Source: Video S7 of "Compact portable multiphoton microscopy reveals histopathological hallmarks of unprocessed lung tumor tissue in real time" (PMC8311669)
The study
The authors use a compact, portable multiphoton microscope (1070 nm femtosecond pulses, about 5 mW on the sample) on fresh, unfixed, unstained human lung tissue removed during lobectomy, and compare the images with standard histology of the same samples.

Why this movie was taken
It shows the microscope's fast "inspection" mode (about 1 s per image), used to move through a sample for an overview. The sample is nontumorous peripheral lung, taken away from the tumor. It is excised tissue and the sample can be moved on a motorized stage, so changes between frames may come from navigation rather than biological motion; the path and any depth changes are not stated. Single panel, three merged label-free signals: green, third harmonic generation (interfaces and inhomogeneities, such as cell membranes, nuclei and lipid bodies); red, second harmonic generation (collagen); blue, two-photon autofluorescence (such as elastin). Printed clock 0 to 32 s; scale bar 100 µm, field about 500 µm wide.

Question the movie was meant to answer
What tissue structure can be made out at about one image per second while moving through the sample?

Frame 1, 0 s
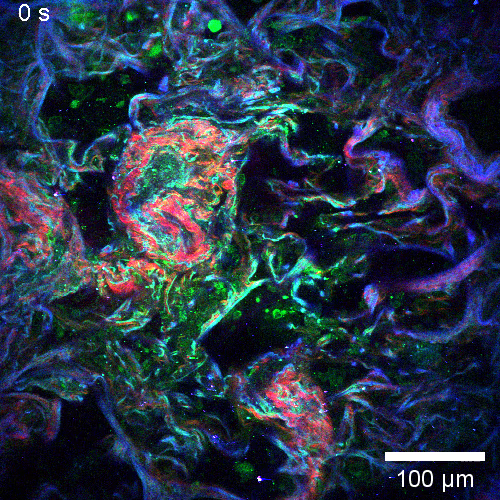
This is the gas-exchange region of human lung, where thin alveolar septa separate airspaces and carry the capillaries. In the living organ, elastin in the septa stretches with each breath and drives recoil, while wavy collagen straightens and limits overexpansion; collagen is thicker around vessels and small airways. The movie asks how much of this architecture can be recognized without stain, at about one image per second, as the operator moves through the tissue.

The excised tissue is no longer ventilated or perfused, and its septa look slack: autofluorescent strands, probably elastin-rich, curl and fold around dark, irregular airspaces, as expected once inflation tension is lost, though cutting could also distort them. Some thicker bands combine autofluorescence with collagen SHG, so the two fibre systems run together. Collagen is densest in several compact bodies, including a rounded one roughly 130 µm across with curved inner layers. This is probably a small vessel or airway wall cut obliquely, but no clear lumen confirms it.

Third harmonic signal outlines septal surfaces and marks rounded bodies, some ring-like and about 10 µm across, in or beside the airspaces. These are probably cells. Human alveolar macrophages average about 18 µm [PMC1459188], so the small rings could equally be blood cells, which third harmonic imaging shows well in other tissue [PMC3225396], or shed epithelial cells; the small, solid bright spots could be lipid bodies. One frame cannot show whether any of them move.

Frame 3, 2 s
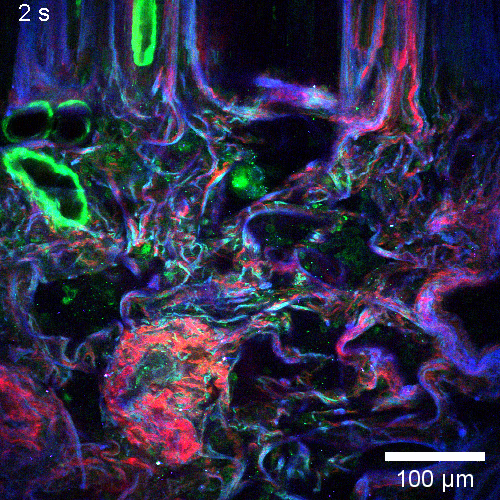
The tissue itself has not reorganised. The field has moved about 200 µm across the same slack parenchyma, carrying the rounded collagen body, its neighbouring airspaces and the wavy septa along as a unit. The parallel vertical streaks are motion during scanning, not aligned fibres.

The rounded body keeps nearly the same collagen SHG but loses about a third of its third harmonic signal, so collagen now dominates its appearance, and its inner layers differ. That probably means a slightly different depth, since a wall does not restructure in seconds. Its collagen-poor core persists, which fits an obliquely cut vessel or airway wall, still without a clear lumen.

Newly entered tissue contains closed profiles with intense third harmonic rims and dark interiors, including a touching pair each about 45 µm wide. A strong rim marks an abrupt optical interface, so these could be residual air pockets in alveoli or lipid-filled adipocytes. Nearby, a granular body about 35 µm across borders an airspace. Human alveolar macrophages average about 18 µm [PMC1459188], so a small cell cluster is likelier than one macrophage.

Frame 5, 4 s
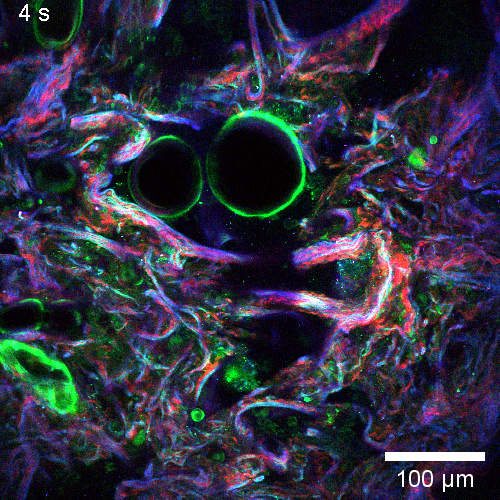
The parenchyma has again moved as a unit, by about 200 µm, bringing in tissue where thick septal bands border an airspace. Their collagen SHG and autofluorescence run in parallel, probably collagen and elastin bundled to share load. Two band ends face each other across a gap of about 50 µm. These could be free edges at an alveolar mouth, where such bundles are known to reinforce the opening, or one band dipping out of focus.

Within that airspace lie two almost perfectly circular profiles, about 75 and 100 µm across, with thin third harmonic rims, empty interiors and no fibrous wall. The airspace around them holds faint third harmonic and autofluorescent specks, as a fluid would, while their interiors give none. Surface tension would round trapped gas this way, so air bubbles in a fluid-wetted airspace now seem likelier than adipocytes, though fat is not excluded.

The granular body keeps its place beside the septum, while the touching pair's rims fade and a ring about 13 µm wide, either a cell or a small droplet, appears nearby. A small focus shift explains this better than cell movement.

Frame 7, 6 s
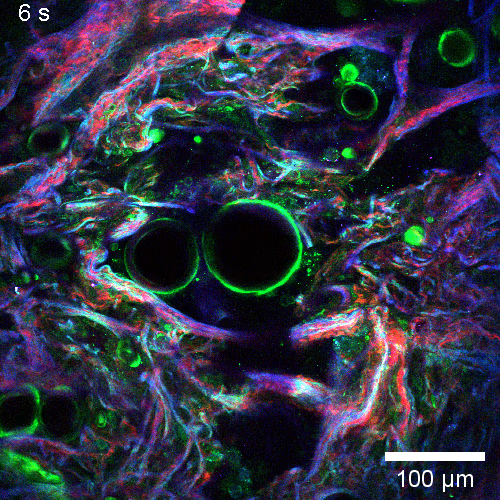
The parenchyma still shows no biological rearrangement. The stage has moved it about 80 µm along the same path, and a slight focus change probably dims the granular body and shortens a hairpin-shaped strand. The two large round profiles briefly elongate together with the neighbouring septal bands, then round up again, so this is scan distortion. Unmerged and fixed relative to the septum, they fit trapped bubbles, though adipocytes would also stay put. The earlier touching pair now looks circular, so it may be the same kind of object.

The newly entered tissue shows clearer alveolar architecture: slender septa carrying collagen SHG and autofluorescence meet at a branching node and partly enclose airspaces. In living lung, such junctions pass tension between neighbouring alveoli. A much broader, collagen-rich band alongside could be a vessel or airway sheath or an interlobular septum. Within one airspace, a ring about 38 µm across touches a solid third harmonic body about 17 µm wide, plausibly a bubble beside a macrophage or shed epithelial cell.

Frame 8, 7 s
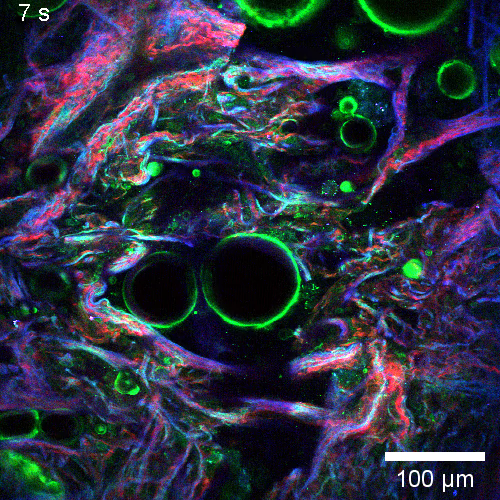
The septa and airspaces keep their arrangement, and the parenchyma has simply travelled another 30 µm or so under the microscope. The touching pair is flattened this time because the tissue moved during the scan.

A slight depth change does revise one identification: the 17 µm body beside the small ring, solid at 6 s, now has a dark centre. It is therefore more likely the cap of a small bubble or droplet, now cut nearer its middle, than the macrophage or shed cell suggested earlier. Across the branching septum, the next airspace holds two more smooth arcs, each from a profile about 90 µm wide or more. Rounded, fibre-free bodies from under 20 to about 100 µm, several lying within airspaces, favour trapped gas or free droplets over adipocytes, though the signals cannot settle this.

The broad collagen-rich band ends abruptly beside this airspace, probably a cut or torn edge. By contrast, a ring about 25 µm wide with a bright crescent, lodged among septal fibres, could be a macrophage, but its nucleus is not clearly resolved.

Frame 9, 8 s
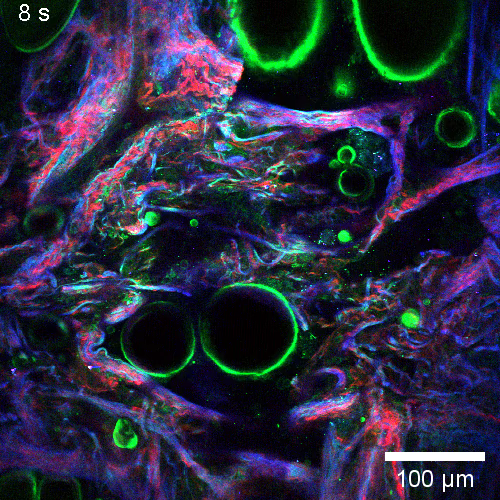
The parenchyma again moves as a unit, by about 50 µm, with no sign of living remodelling. The two large airspace profiles and the fibres at the opposite margin stretch together because the tissue is travelling during the scan, while structures between them keep their shape.

A slightly different depth probably explains the dark cleft that now divides the broad collagen-rich band. One part continues as a long strip edged by autofluorescence, so my 7 s note that the band ends abruptly applies only to the other part. There, coarse, wavy collagen bundles are clearer. Such slack crimp fits collagen that would straighten under load, in a vessel or airway sheath or interlobular septum.

Beside the small hollow droplets, a granular patch about 40 µm across carries third harmonic and autofluorescent specks. Alveolar macrophages often hold autofluorescent granules, but in humans they average about 18 µm [PMC1459188], so a cluster is likelier than one cell, and septum seen face-on is possible. The former crescent-bearing ring now looks irregular and folded, leaving its macrophage identity unsettled.

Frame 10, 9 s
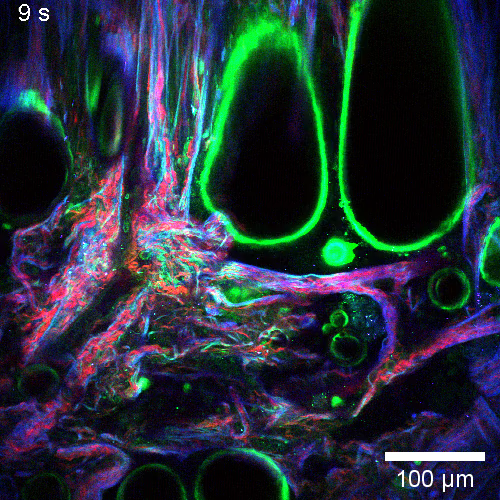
The parenchyma travels much farther this time, about 165 µm, with its septa, droplets and granular patch keeping their arrangement. Fibres in the newly entered tissue look straight and parallel, and the two large airspace profiles look teardrop-shaped. Both come mainly from motion during the scan, so neither shows collagen under tension.

The nearer large profile is now seen closed, about 120 µm at its widest, and no fibrous wall encloses it. Its rim bends inward where a knob of collagen and autofluorescent fibres touches it. The interface therefore seems deformable, as expected for a bubble pressed against tissue, although an adipocyte would also indent.

Between the two profiles, a faint spot at 8 s has become a bright body about 28 µm across, with concentric inner structure, faint autofluorescence and a ragged projection. A depth change best explains its appearance. It could be an alveolar macrophage or shed cell, but no nucleus is resolved, and a droplet with attached debris remains possible.

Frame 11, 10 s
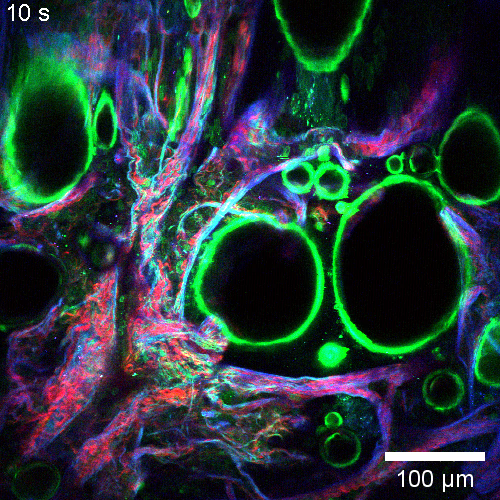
The parenchyma shows no remodelling. It has travelled about 100 µm further as a unit, and the nearer large profile, teardrop-shaped at 9 s, is now almost circular at about 125 µm, confirming that the taper came from motion. Its neighbour remains oval, so stretching there may be partly real or residual.

A slender, curved septal strand, with collagen SHG and autofluorescence running together, now arches around the nearer profile from the fibrous knob. With the septum opposite, it partly outlines the alveolar airspace holding both profiles. The rim is still dented by the knob and also dips where another fibre bundle meets it, strengthening the case for a soft interface, probably trapped gas, pressed against tissue.

Beneath the arch, two thick-rimmed rings about 30 and 35 µm wide touch without visibly merging, probably small bubbles or droplets. Beyond the arch, a granular patch and faint oval outlines could be cells on a septum seen face-on, but motion stretches them and no nuclei are resolved.

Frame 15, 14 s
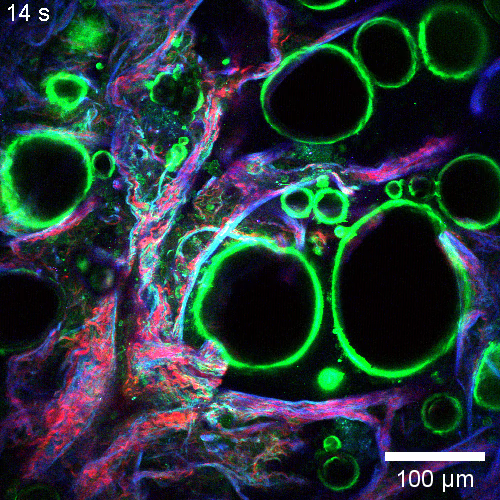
The tissue now rests almost still, so true shapes can be separated from scan distortion. The septa, the profiles and the body between the two large profiles keep their arrangement until the field shifts about 25 µm near the end, and the diameters of the two large profiles stay the same within about 1 µm. Fibres that looked straight at 10 s are now recorded as wavy, branching septa rich in collagen and elastin-like autofluorescence, confirming slack parenchyma.

The larger airspace profile remains about 130 by 170 µm at rest, which settles the 10 s doubt: its oval shape is real. A free bubble would round up, so if it is gas it is probably squeezed by septa and neighbours. Soft fat would deform too.

Beyond the arched strand, three more profiles, about 60 to 110 µm wide, lie in a row. At least two touch without merging. The largest is flattened where a thin septal strand crosses it, again suggesting a compliant interface.

Among the septa, a cavity about 50 µm wide has a scalloped third harmonic rim beaded with small bodies, perhaps cells lining a small airspace or vessel.

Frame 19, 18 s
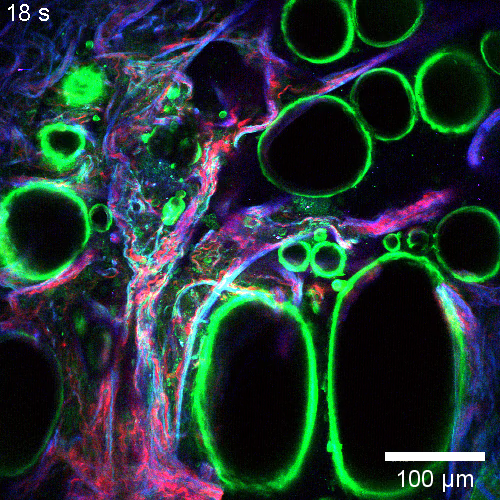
The excised parenchyma holds its arrangement for about two seconds. No profile grows, drifts or merges, and the dent beside the fibrous knob persists, so these interfaces are mechanically settled. The tissue then travels about 50 to 85 µm as a unit, and the two large profiles and nearby septa stretch together because it is moving during the scan.

Newly entered tissue adds a touching pair of profiles, each about 70 µm wide, across a slender oblique septum from the earlier row. Both sides of this septum therefore hold rounded bodies, probably trapped gas in neighbouring alveoli, although clustered adipocytes could pack similarly. Nearby, an irregular space about 80 to 90 µm across is closed by collagen and elastin-like strands and lacks a smooth third harmonic rim. It may be a fluid-filled alveolus, with little optical contrast at its wall.

A fuzzy body about 40 µm across brightens while the scalloped cavity's rim fades, suggesting a small depth change. Having no dark centre, it could be a droplet cap or a cell cluster.

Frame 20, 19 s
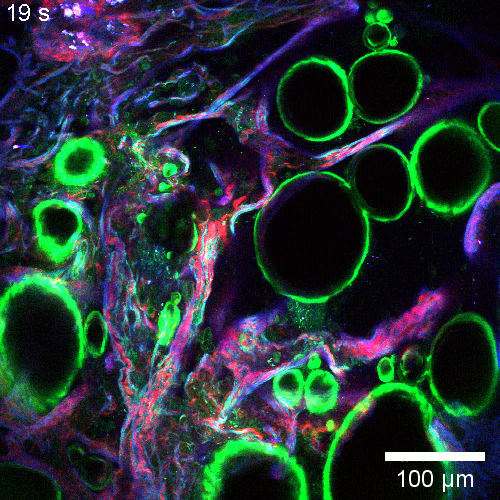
The excised parenchyma still shows no remodelling. It has travelled roughly 70 to 130 µm, the shift growing across the scan, so the profiles' new elongation is motion rather than swelling.

A small depth change settles one earlier doubt: the fuzzy body now has a dark centre and a thick third harmonic rim, so it was the cap of a hollow droplet or bubble, not a cell cluster. The two touching rings beneath the arched strand partly fill in instead, as if cut nearer their caps, and the strand's far end drops out of the optical section.

A faint, speckled third harmonic patch about 40 µm wide bridges the gap between one large profile and the septum, perhaps cell debris or protein-rich fluid.

Newly entered tissue includes a collagen-rich patch about 100 µm across, with grains bright in several signals. These could be pigment, such as inhaled carbon or lipofuscin in macrophages, but no cell outlines confirm it.

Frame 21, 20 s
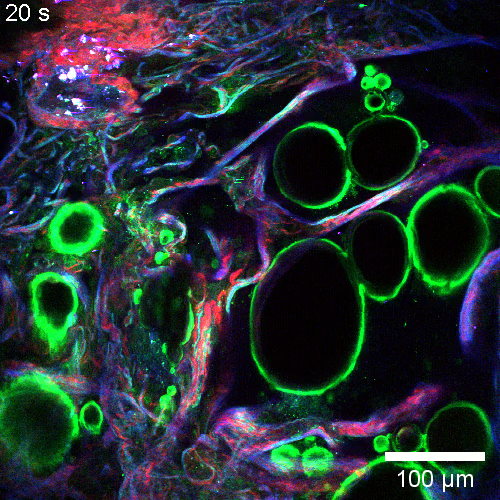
The excised parenchyma still shows no remodelling. It has moved as a unit by about 65 to 90 µm, unevenly within the scan, so the largest profile's stretch from about 130 to 155 µm is motion, not swelling.

The grain-bearing collagen patch now resolves into an oval body about 110 µm long, with a collagen-rich rim, a collagen-poor core and bright grains in and above it. This is probably a small vessel or airway cut obliquely, or a fibrous nodule. Inhaled carbon is known to collect in such connective tissue, so pigment remains plausible, but no lumen or cell outlines are clear.

A slight depth change opens the former fuzzy body's dark centre further, while the two touching rings and a larger profile fill in. These rounded bodies therefore sit at different depths.

Among small beads beside the touching pair, a granular, faintly autofluorescent body about 15 µm wide could be a macrophage or shed epithelial cell, though no nucleus is visible.

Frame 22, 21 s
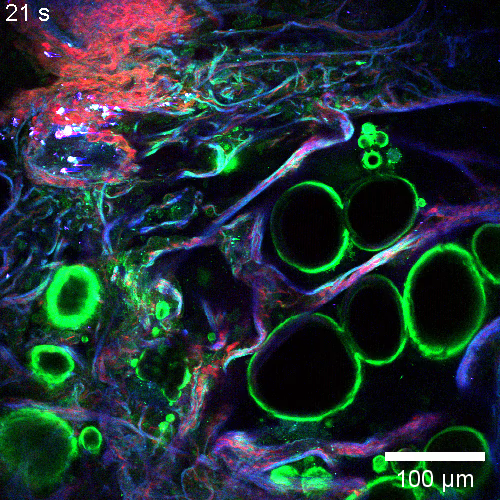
The excised parenchyma still shows no remodelling. It has moved about 60 µm, but structures scanned last shifted only about 20 µm. The largest profile's apparent shortening from about 155 to 108 µm, at nearly unchanged width, is therefore motion rather than collapse, and its contacts persist.

Newly entered tissue shows the grain-bearing oval body merging with a dense, felt-like collagen mass at least 150 µm across, beside a mesh of fine, curled autofluorescent strands. This makes the oval body more likely part of a connective-tissue sheath, around a vessel or airway or in an interlobular septum, than an isolated nodule. The grains cluster where the two meet, consistent with pigment lodged in connective tissue, though their composition is unknown.

Beside the touching pair, several beads show dark centres, as hollow droplets would. Their 15 µm neighbour stays speckled and faintly autofluorescent throughout, modestly strengthening the case for a macrophage or shed cell.

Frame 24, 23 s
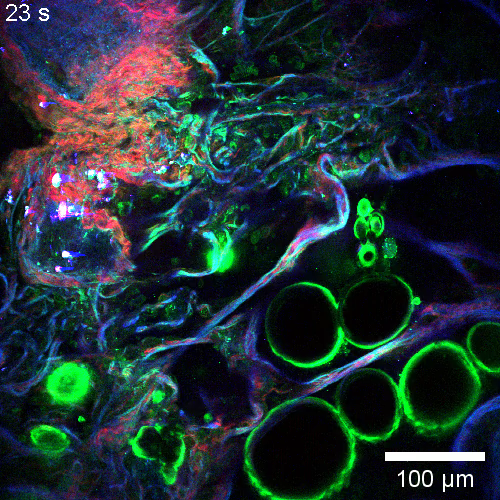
The excised parenchyma still shows no remodelling. It has been carried about 50 to 100 µm as a unit, unevenly within the scan. The paired profiles stretch and then shorten while one in the row rounds up, which is scan motion; their contacts persist.

The felt-like collagen now proves to be part of a broad, curved rim, with collagen on both sides of a finely textured, weakly autofluorescent core. This strengthens the vessel or airway wall reading: the core could be smooth muscle or luminal contents, but no open lumen is visible.

The S-shaped septal strand is now seen folding back toward the next septum, so it is probably a slack, continuous band rather than a free end. The scalloped cavity's rim becomes continuous and lobed without a fibrous wall, making a distorted bubble or droplet more likely than the cell-lined space I suggested earlier. Two thick-rimmed rings fill in and a solid third harmonic body brightens on nearby septal fibres, indicating a depth change. The speckled 15 µm body again differs from its hollow neighbours, still fitting a macrophage.

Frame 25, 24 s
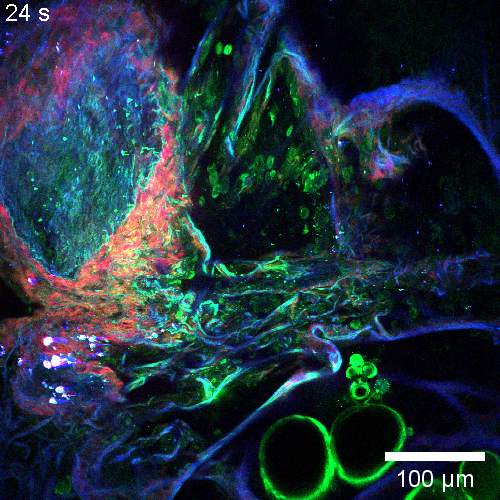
The excised parenchyma still shows no remodelling. It has travelled about 135 to 180 µm, unevenly within the scan, so the grain-bearing oval looks flattened by motion.

The large collagen-rimmed body now shows a core at least 150 µm wide, cut by the field edge, and over 200 µm long as scanned, with fine, roughly parallel texture in autofluorescence and third harmonic signal. A thin, ragged autofluorescent line separates much of it from the collagen coat. Smooth muscle with elastin under an adventitia would fit, making an obliquely grazed vessel or airway wall likelier than luminal contents, although scan motion may exaggerate the alignment.

Beside it, septa frame a tapering space with scattered oval bodies about 8 to 17 µm long. These are probably cells: blood cells, shed epithelial cells, cells of a septum seen face-on or, for the largest, alveolar macrophages, which average about 18 µm in humans [PMC1459188]. An autofluorescent, collagen-poor arch, probably elastin-rich, borders the next airspace. The solid third harmonic body on the septal fibres has faded strongly, most likely through a depth change.

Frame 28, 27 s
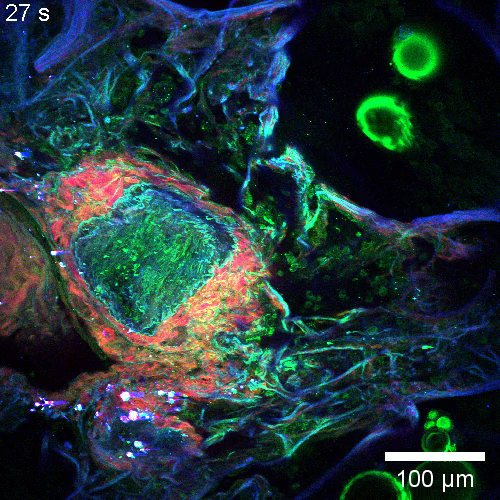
The excised parenchyma still shows no remodelling: the stage carries it about 50 µm, it rests for about a second, then it moves up to about 80 µm sideways.

The collagen-rimmed body now appears complete. Its core is about 150 µm across, so the length over 200 µm I gave at 24 s was exaggerated by motion. A wavy autofluorescent line runs almost all the way round, inside a collagen coat that is thick on some sides and thin on another. A buckled elastic lamina in an unpressurised small artery would fit, though an airway is not excluded. The core is now more granular in third harmonic signal, which reopens luminal contents, such as packed blood cells, alongside smooth muscle. Across a narrow cleft lies another collagen-rich body, perhaps its partner in a bronchovascular bundle.

At rest, the bodies in the tapering space look rounder, many about 10 µm and ring-outlined, favouring cells. That is small for human alveolar macrophages, so blood cells or shed epithelial cells fit better; nuclei are not resolved. The strongly arched septum flattens, so its arch was mostly scan distortion. Two thick-rimmed profiles, about 45 to 50 µm wide, lie free in the airspace beyond, probably bubbles or droplets.

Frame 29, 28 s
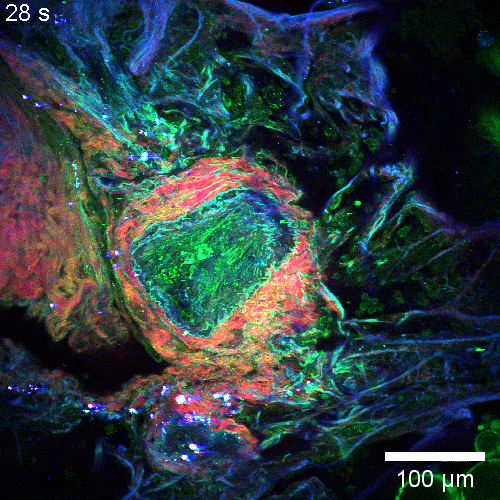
The excised parenchyma still shows no remodelling; it has moved about 55 to 120 µm, unevenly within the scan, so the core's more slanted outline is distortion. The two airspace droplets are mostly carried out of the field, and only faint glows remain of the edges still in view, which suggests a depth change too.

At this depth the collagen-rimmed body looks more layered. Along part of its edge, two roughly parallel autofluorescent lines enclose a thin, collagen-poor zone, up to about 25 µm wide, inside the collagen coat. Elastic laminae on either side of smooth muscle would fit a small artery, but a folded or grazed wall could look similar. The inner line's sideways teeth were already present while the tissue rested at 26 s, and neighbouring tissue in the same scan lines is not displaced with them. Scan motion therefore does not create them, and they remain evidence for a folded lining. The core's streaks and brighter central grains still do not separate muscle from luminal contents.

Across the cleft, the neighbouring body proves to be a large mass of coarse, coiled collagen, about 300 µm long, strengthening the bronchovascular-bundle reading. Septal fibres fan from the collagen beside it; in living lung such attachments transmit traction to vessels and airways.

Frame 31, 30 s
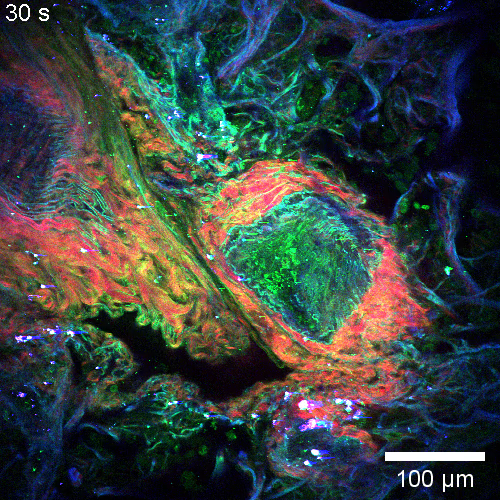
The excised parenchyma still shows no remodelling. It began moving again partway through the 29 s scan and has now travelled about 55 to 120 µm, depending on scan position, so the first core's extra slant is distortion. The wavy line along that core's lower far edge has faded, probably through motion blur or a small depth change.

The neighbouring body is not solid collagen, as my 28 s note implied. It has its own collagen-poor core, bordered by fine, closely stacked, wavy lines in autofluorescence and third harmonic, then coarse, coiled collagen. In rat aorta, autofluorescent elastic fibres are flanked by parallel third harmonic lines [PMC3225396], so elastic layers in a vessel or airway wall fit well; smooth muscle is also possible. Stage motion slants the stack, but neighbouring tissue in the same scan lines does not share its waves, so they are not scan jitter.

A fibrous band, at least 400 µm long, follows the seam between the two bodies. Two walled structures side by side strengthen the bronchovascular-bundle reading, but do not show which is artery or airway. The dark space below, over 200 µm long with a scalloped collagen edge, could be an airspace, a lymphatic or a tear.

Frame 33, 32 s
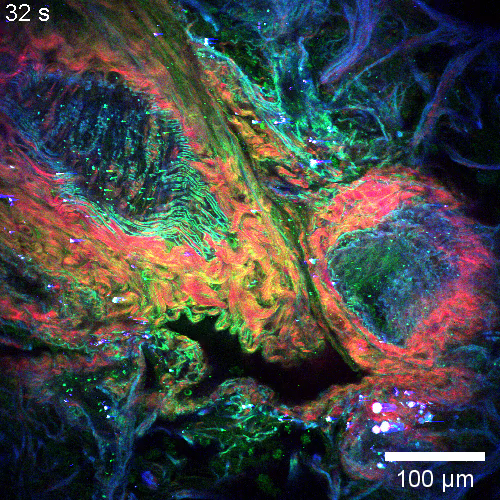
The excised parenchyma still shows no remodelling. It has travelled about 70 to 115 µm, unevenly within the scan.

The second collagen-coated body now shows almost its whole core, about 150 µm across. Closely stacked wavy lines, bright in third harmonic and autofluorescence, line its lower and near sides, where collagen begins. They could be elastic lamellae or smooth-muscle layers, folded because the vessel or airway wall is unpressurised; neighbouring tissue does not share their zigzags, so these are not simple scan jitter. The core holds steep, roughly parallel strands with some collagen rather than open space, favouring wall cut obliquely over an open lumen.

In the first core, the third harmonic grains and much of the inner border fade, probably through a depth change, so the grains occupy a thin layer and their identity stays open. The brightest grains in the oval body below look like discs about 10 µm wide, possibly pigment-laden macrophages, although saturation could round them. They saturate all three signals at once, as carbon particles do in other tissue by emitting broad white light under femtosecond pulses [PMC10193698].

At one image per second, fibre architecture and walled structures are recognizable; artery, airway and individual cell types remain uncertain.

